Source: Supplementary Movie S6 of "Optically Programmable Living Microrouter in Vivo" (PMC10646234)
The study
The authors use scanning optical tweezers (1064 nm laser, 60x water objective) to trap red blood cells (RBCs) inside blood vessels of living, anaesthetised adult zebrafish and spin them, and test how the local flow this makes affects nearby small objects (targets).

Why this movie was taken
It is part of the tests with several targets at once. Five RBCs are trapped in a pentagon and numbered 1-5; the gaps between neighbours are called ports. The direction of each RBC can be set separately. The laser is meant to act on the RBCs, not on the targets. Images are grey transmitted-light, with no fluorescence. In the opening frame, red dashed circles mark clockwise and blue anticlockwise rotation; the red arrow marks blood flow. A target is labelled "MP", which the paper does not define; the text suggests these targets are nuclei taken from RBCs (radius about 1 µm). Single panel, probably several clips in sequence (unsure). RBCs are about 8.6 µm across. No clock; at least the last part is labelled speed X3.

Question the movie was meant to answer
How, if at all, do several targets move relative to the five RBCs as the rotation directions are changed?

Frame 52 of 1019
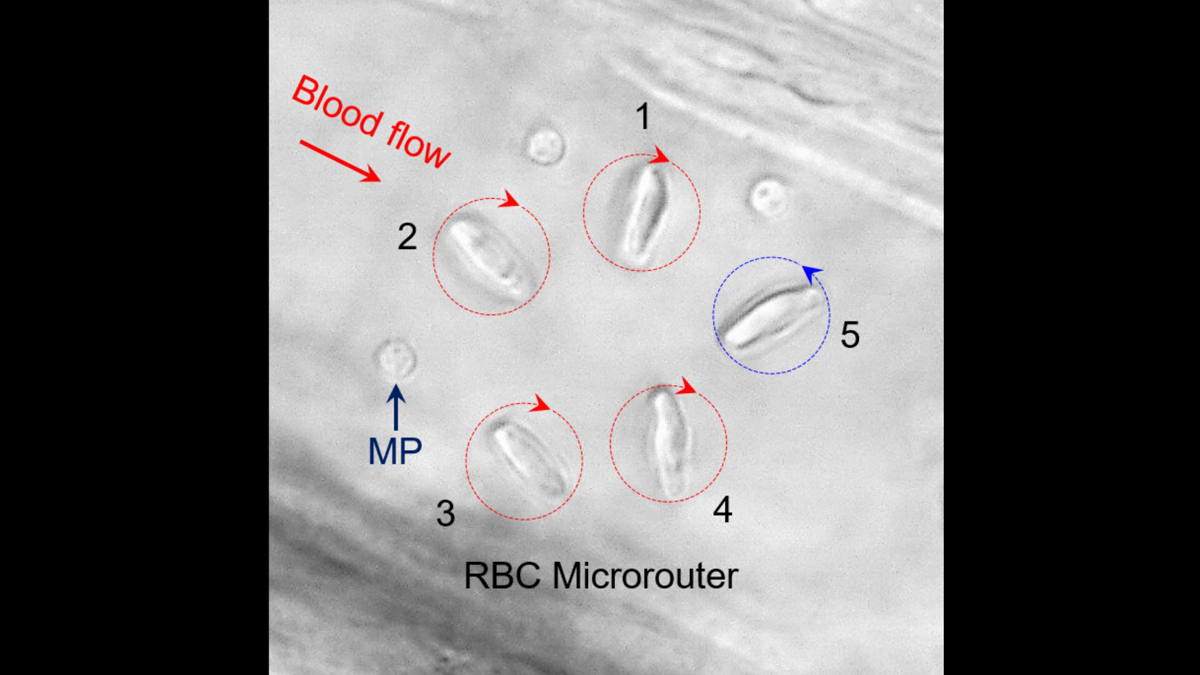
A zebrafish blood vessel is being used as a low-Reynolds-number fluid device, built from the fish's own red cells. Fish RBCs are nucleated, flattened ellipsoids that normally travel passively in plasma. Here five are held by the laser in a pentagon, seen as narrow, roughly edge-on profiles between the linear tissue bands that probably mark the vessel margins. At this scale viscosity dominates, so a spinning cell drags plasma around it and its flow dies away almost as soon as it stops.

The experiment asks whether rotation direction can decide which port a target passes. Cell 5 is marked anticlockwise and the other four clockwise. Counter-rotating neighbours should push plasma the same way through their gap: inward at port 1–5 and outward at port 4–5. In the other ports, co-rotating neighbours drive opposing streams that should largely cancel, leaving shear.

Three small round targets, probably RBC nuclei, sit outside the ring near ports 1–2, 1–5 and 2–3, the last labelled MP. If the local flow governs transport, the one by port 1–5 should be favoured to enter, although the background blood flow also acts on it. The cells' long axes differ, as expected for separately steered traps, but one still frame cannot show that they are spinning.

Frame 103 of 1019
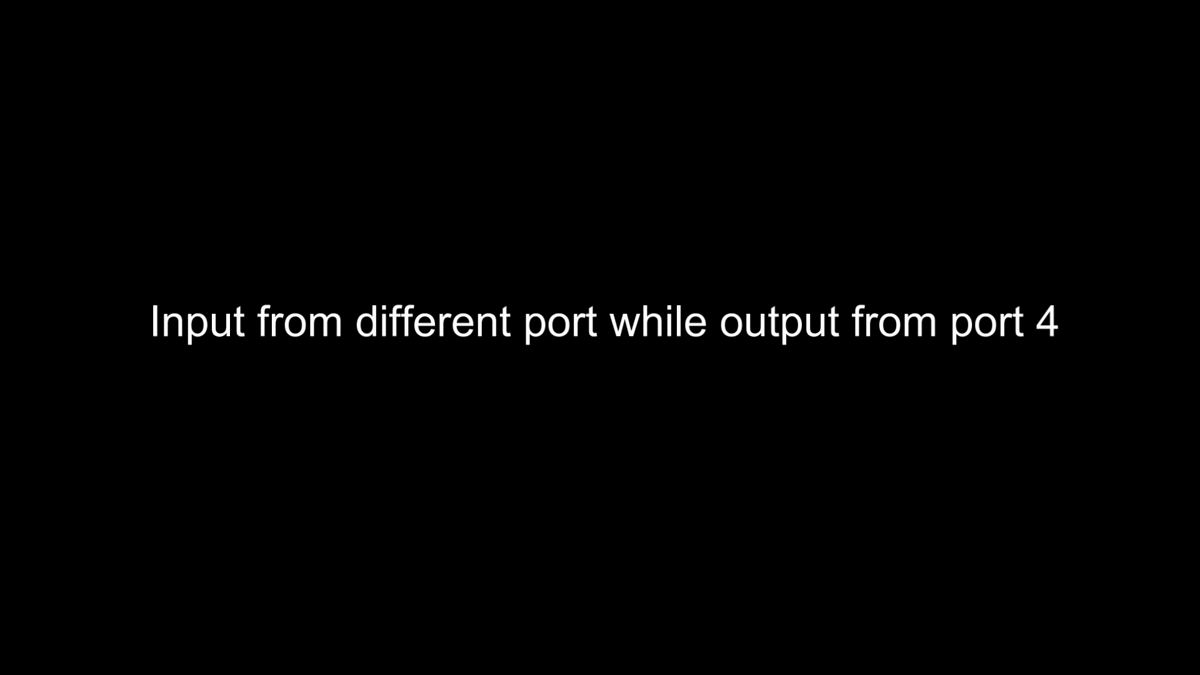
No cells or targets are visible in this interval's last frame, so it gives no evidence yet of transport. The title card sets the next test: targets should enter by different ports but always leave by port 4, which is probably the gap between cells 4 and 5. That matches the outward stream predicted there from the opening directions.

The likely rule is simple. If cell 4 stays clockwise and cell 5 anticlockwise, both should drag plasma outward through their shared gap. The inlet should then sit wherever direction changes again around the ring. Reversing cell 1 as well, for example, should move it from gap 1–5 to gap 1–2, and reversing cell 2 too should move it to gap 2–3.

The marked blood flow also points roughly out through gap 4–5, so exit there alone would not separate RBC-driven flow from ordinary drift. Entry that follows the reversals would be stronger evidence.

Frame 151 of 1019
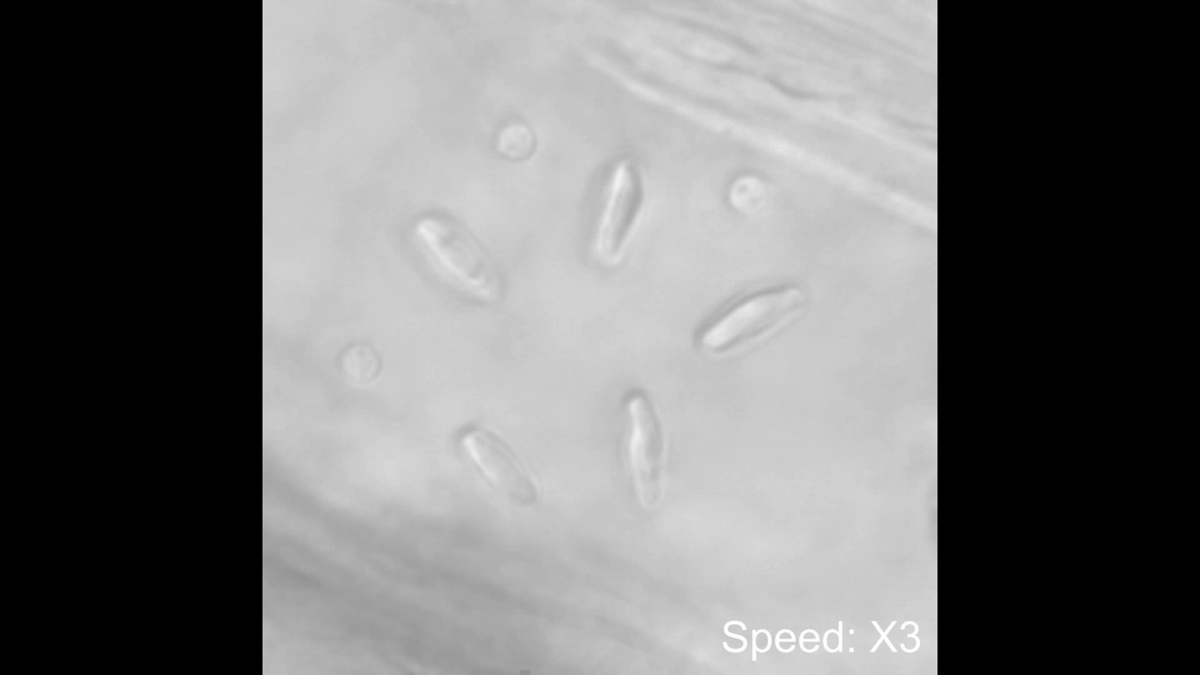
The transport test has opened, but no target has been delivered yet. The five trapped red cells still surround an empty patch of plasma, and all three targets lie outside, beside gaps 1–2, 1–5 and 2–3 (numbering carried over from the opening frame). That is much the same layout as at the opening, so the clip has probably only just begun, and it gives no evidence yet of an inlet.

Cell 2 shows a broader profile with an oval internal body, probably its nucleus, while the other cells look narrower. Flattened cells turned to different angles would look like this, which fits independent steering but does not show rotation or its direction.

Two targets sit on the upstream side of the ring, so background flow could help carry them across to the predicted outlet at 4–5. The one beside gap 1–5 lies off to the side instead. To pass in through that gap it must move across the marked blood flow and slightly against it, so drift alone should not take it there. The informative evidence will be which gap each target enters, and in what order.

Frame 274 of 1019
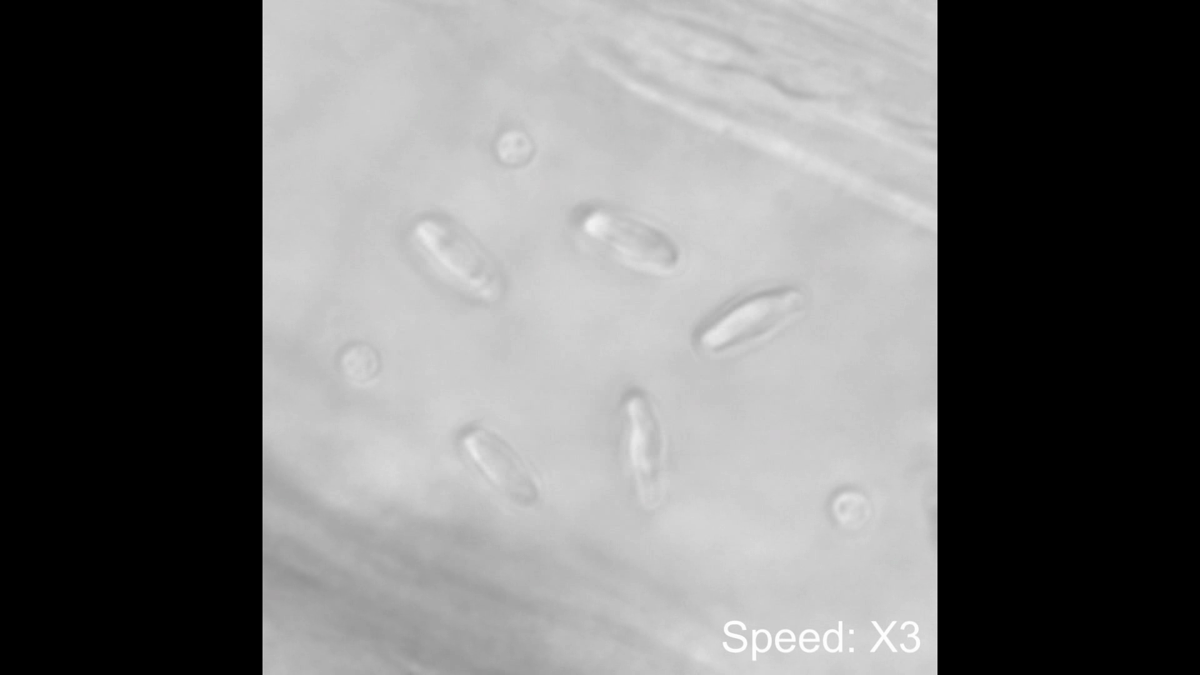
The spinning cells deliver the first target, and its whole route can be seen. It starts inward almost at once, slips between cells 1 and 5, crosses the enclosed plasma close to cell 5, leaves between cells 4 and 5 and stops just under two cell lengths outside. That is the predicted route from inlet 1–5 to outlet 4–5. Its inward leg runs across the marked blood flow and slightly against it, which drift cannot explain but drag from counter-rotating neighbours can.

All five cells are clearly rotating. At first cell 1 turns in step with cells 2–4 while cell 5 mirrors them. After the delivery, cell 1 takes up cell 5's pattern, so it has probably reversed, which should shift the inlet to port 1–2.

The second target sits just outside that port, yet it stays within about 0.1 µm of its place for roughly as long again as the first target's whole journey took, and only edges off at the very end. The delivered target is equally still. Nearby spinning cells should disturb free particles, so something probably holds both, either the vessel wall or an unseen laser trap.

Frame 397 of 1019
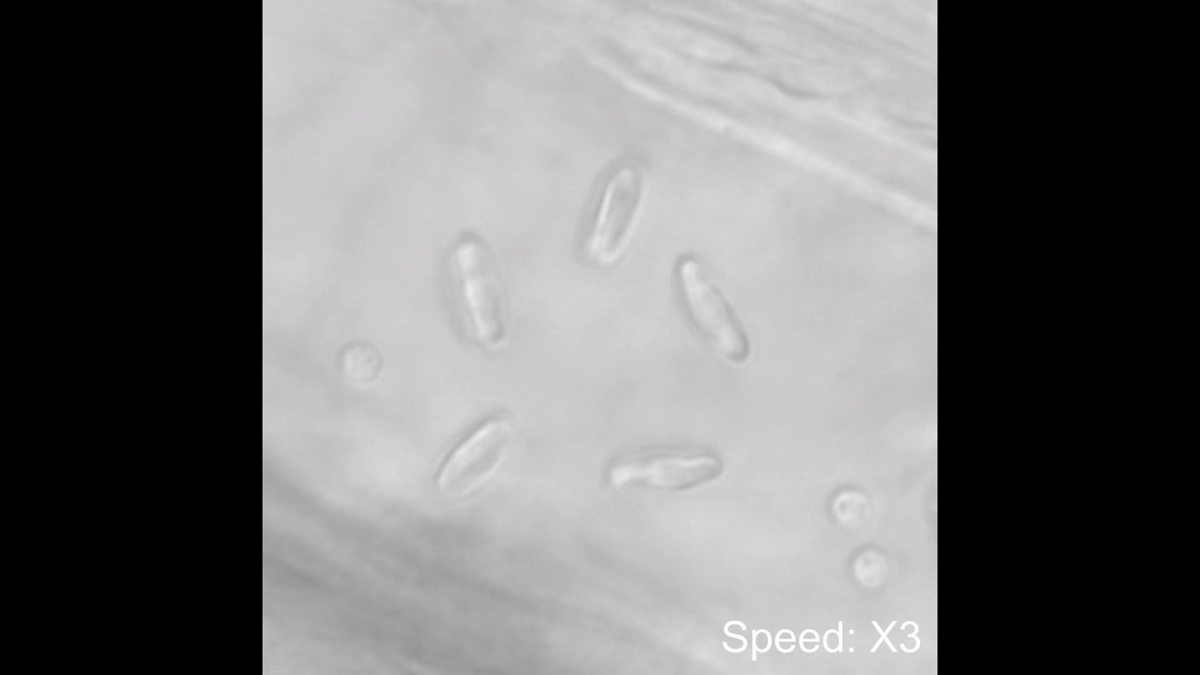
The reversed ring delivers the second target. It passes between cells 1 and 2, crosses the enclosed plasma, leaves between cells 4 and 5, then slides past the first target and stops a few micrometres beyond it. Cell 1 now turns with cell 5, anticlockwise if the opening labels hold, while 2, 3 and 4 mirror them. The inlet has therefore moved to the gap where rotation sense now switches, while the outlet has stayed put.

The target darkens as it crosses and brightens again outside the ring. It probably shifts in depth, so the flow that carries it may not lie wholly in one plane. The held targets keep a steady appearance, which suggests that this one is loose in the plasma while it crosses.

Once outside, neither delivered target moves while the cells keep spinning, even when the second passes close to the first, and the third target waits fixed by port 2–3. Fading flow would slow them, but stillness this complete suggests that they are held, by the wall or by an unseen trap.

Late on, cell 2 loses step with cell 3 and instead follows cell 1, so it has probably reversed too. That should make gap 2–3 the next inlet.

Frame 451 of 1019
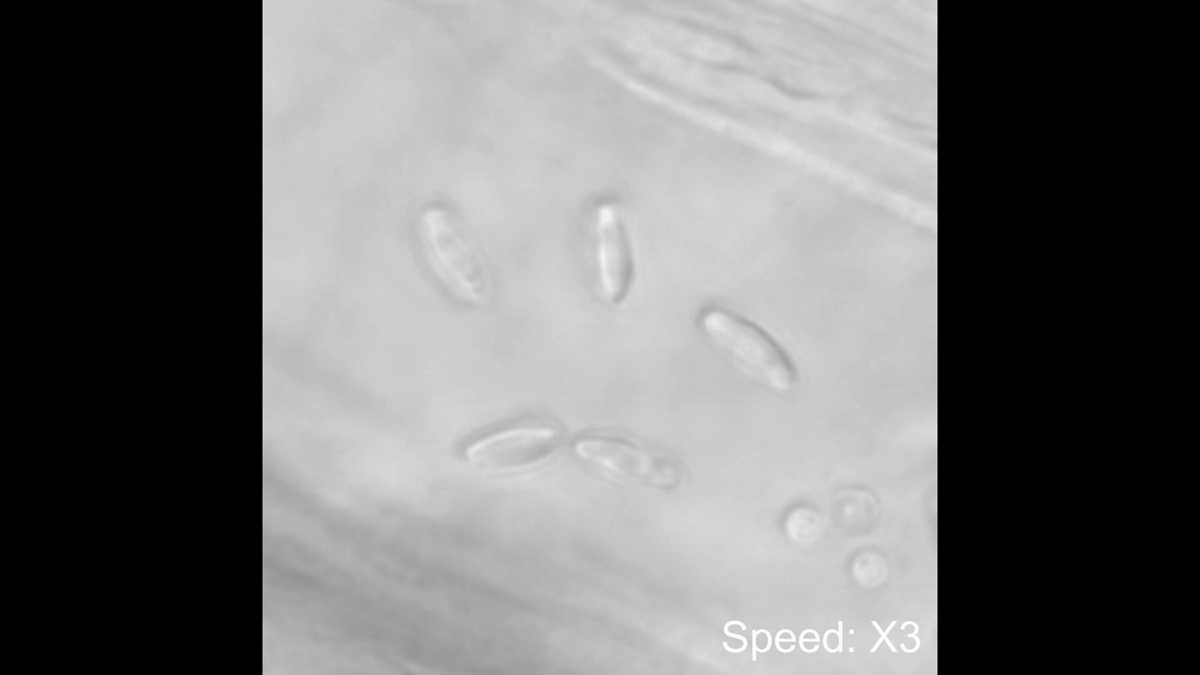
The ring carries the third target through, from inlet 2–3 to outlet 4–5. The target, motionless until now, creeps toward the ring, speeds up through the gap between cells 2 and 3, crosses the enclosed plasma past the tip of cell 4, leaves between cells 4 and 5 and ends close to the other two. Cells 1, 2 and 5 turn in step while 3 and 4 mirror them, which supports the reversal of cell 2 and leaves 2–3 and 4–5 as the only counter-rotating gaps. The inlet has followed the reversals again, as drag between opposing spinners predicts.

Meanwhile an out-of-focus particle comes in from the downstream side. It creeps toward the delivered targets, against the marked blood flow and the ring's outflow, then rushes the last few micrometres and merges with the first delivered target, which afterwards looks larger and blurred. A particle pulled in ever faster at close range is what an optical trap would produce, so the laser is probably holding that delivered target. Local recirculation or adhesion could also contribute. Resting targets are therefore poor evidence about how far the flow reaches.

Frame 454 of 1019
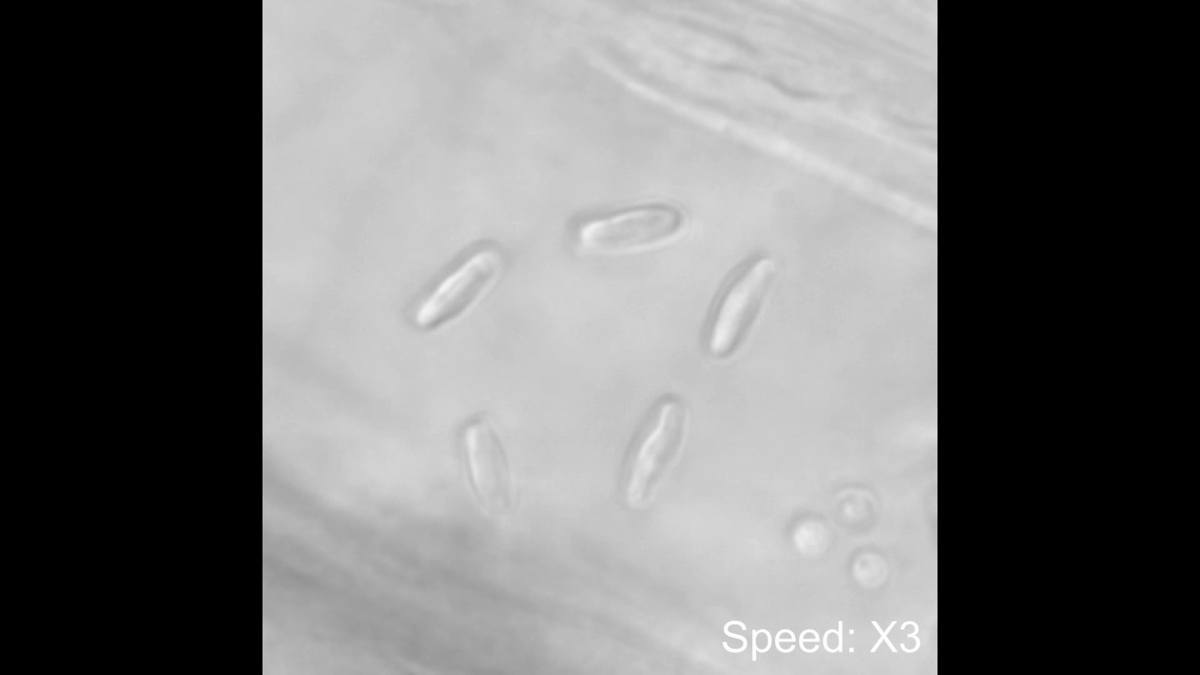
The outflow from the ring is finishing the third delivery. The last target to leave moves about a micrometre farther from port 4–5 while the lowest of the three stays put. A push that fades with distance would do this, but if the older targets are held, their stillness says little about the flow. The first delivered target still looks blurred and changes slightly, probably because the particle that joined it is settling above or below it.

All five red cells have turned by about a quarter turn or its equivalent. A quarter turn looks alike in either sense, so this step neither strengthens nor weakens the assigned directions. Cells 3 and 4, nearly tip to tip before, now stand apart, so they did not stick: elongated cells sweeping round make their gap narrow and widen by themselves.

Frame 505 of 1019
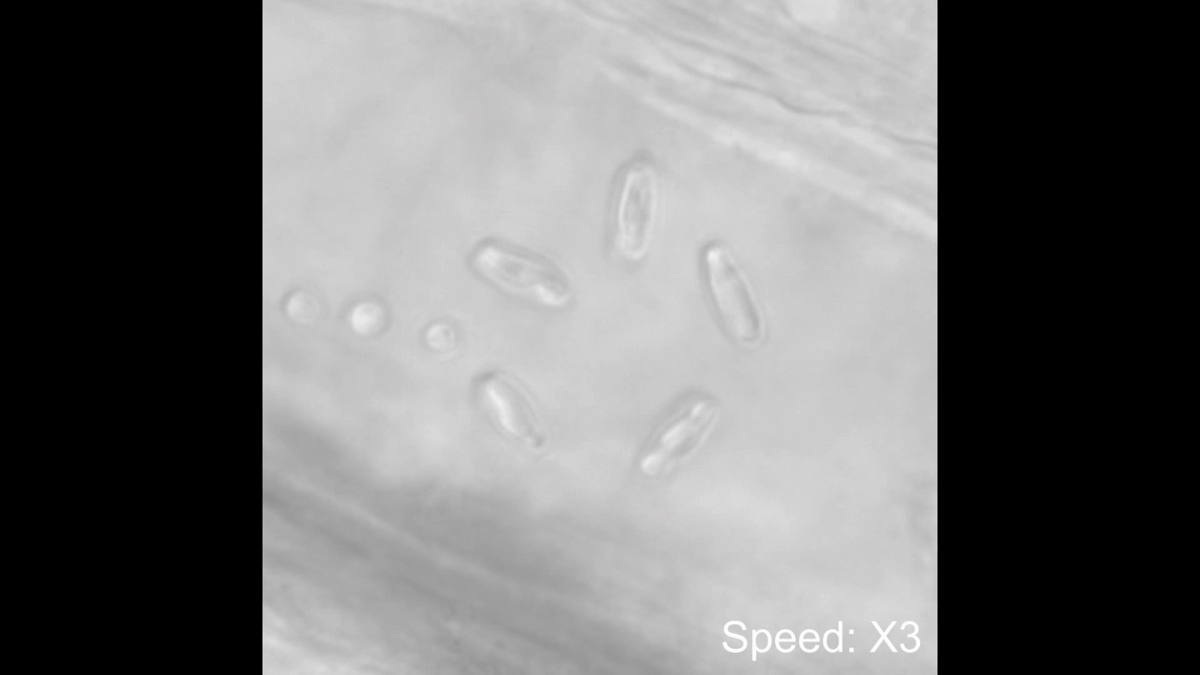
The same five-cell device has been reset for a new test: can one fixed inlet feed several targets in turn? Three targets now wait in a loose file outside the gap that should be 2–3, nearly opposite the 4–5 outlet. The titled route, in by port 2 and out by port 4, fits ports named for the gap between a cell and the next one up, if the numbering carries over. How the targets got there is not shown, so this is a new starting arrangement rather than backward transport.

No delivery or rotation can be read from this single view. The third-delivery setting should work unchanged: cells 1, 2 and 5 anticlockwise, 3 and 4 clockwise. Because the pull from spinning cells fades with distance, the nearest target, about half a cell length outside, should enter first, with the others following one by one. Background flow also runs roughly from inlet to outlet, so a uniform advance of the whole file would suggest drift, whereas sudden acceleration at the gap would point to the red cells.

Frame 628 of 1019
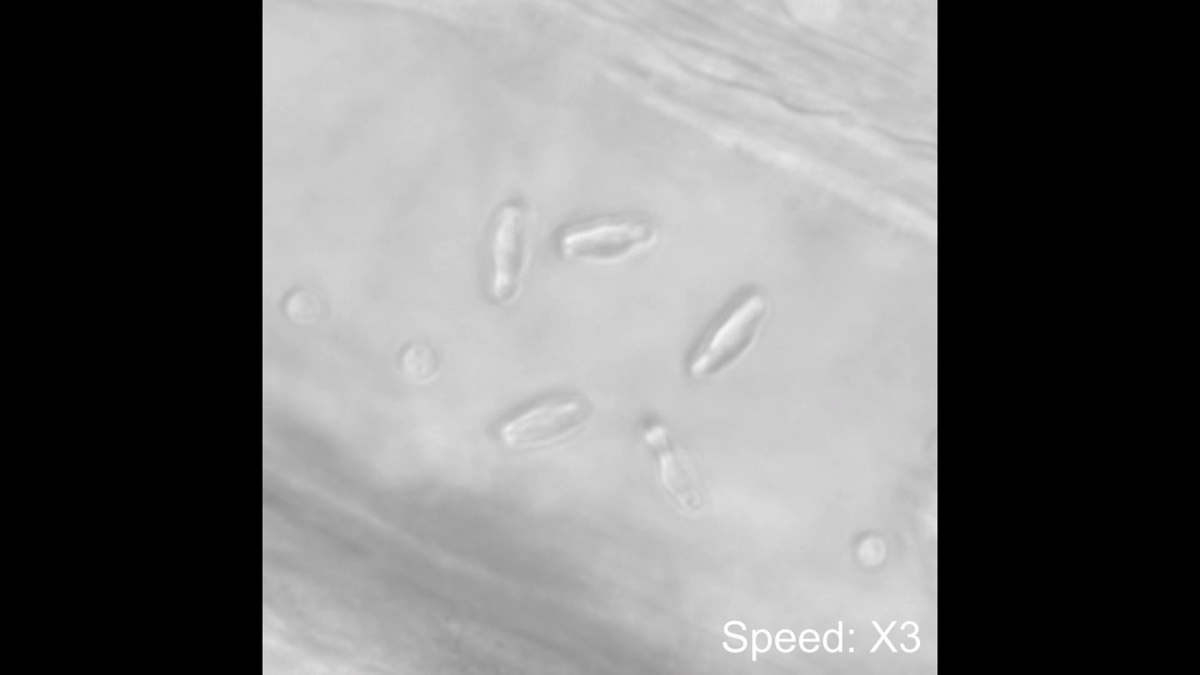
The ring is now feeding its waiting targets through one inlet, singly. The nearest goes in between cells 2 and 3, crosses the enclosed plasma, leaves by gap 4–5 and stops about two cell lengths out. Cells 1, 2 and 5 turn together while 3 and 4 mirror them, in the same pattern throughout, so no reversal is needed.

The second target does not move at all during this delivery or for some time after it. It then shifts about 3 µm sideways, not toward the ring, in small steps with halts between them, and only afterwards jumps several micrometres toward gap 2–3. Steady viscous pull would have drawn it smoothly inward. The stepwise start suggests that an unseen trap holding it was moved before letting go, although wall contact giving way in stages is possible. Nearness to the inlet may help set the order, but release probably sets the timing.

The second target also loses its bright centre as it moves inward, probably through a change in depth. The third has not moved. A uniform bloodstream advancing the whole file is unlikely, but a held target cannot rule out a weak one.

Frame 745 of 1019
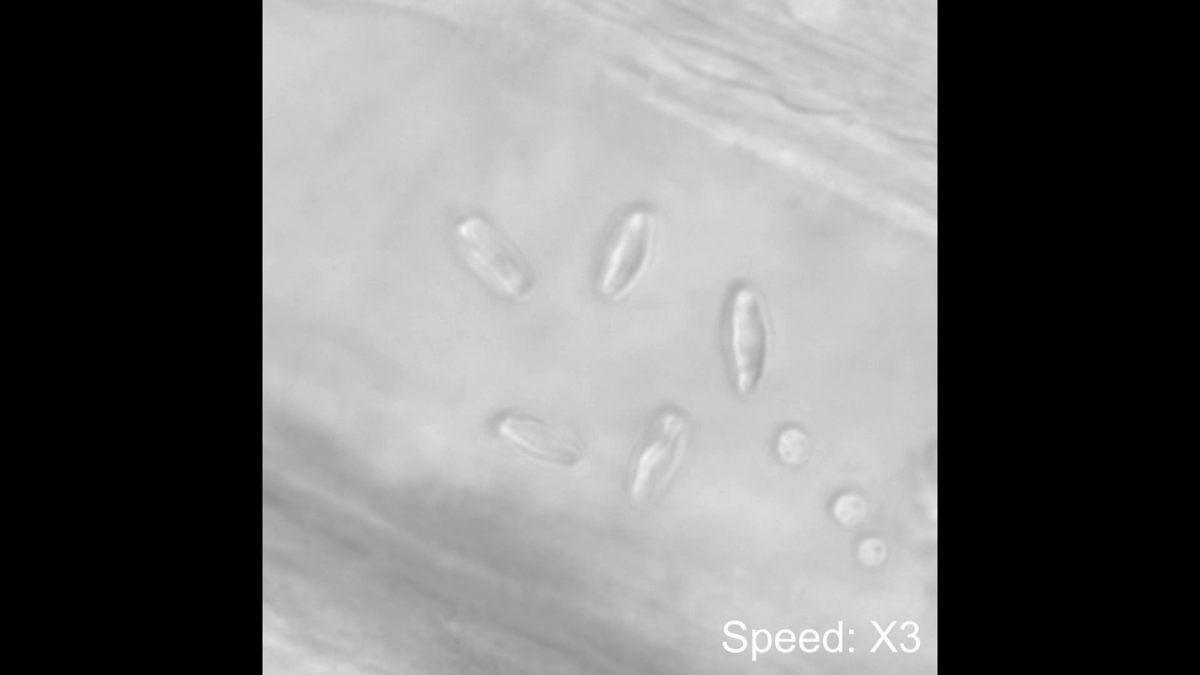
The ring passes the second and third targets through the same route, in by gap 2–3 and out by gap 4–5, one after the other. The second crosses the enclosed plasma close to cells 3 and 4. Only later does the third reach the inlet, cross mid-ring and emerge just outside the outlet. Cells 1, 2 and 5 keep turning oppositely to 3 and 4, so one fixed rotation pattern serves every target.

The second target stops within about 0.2 µm of the spot where the first target of the opening run came to rest, although the vessel tissue has meanwhile moved by about a micrometre in the view. A hold by the vessel wall should have moved with the tissue, so the resting place is probably a laser trap.

The third target's start also weakens my view that nearness alone set the order. It stays fixed nearly two cell lengths away, suddenly covers about a cell length, slows almost to a halt outside the gap, then speeds up again through it. The first burst, far from the cells, looks like release or transfer from a hold, while the second acceleration, at the gap, is what drag from spinning cells predicts.

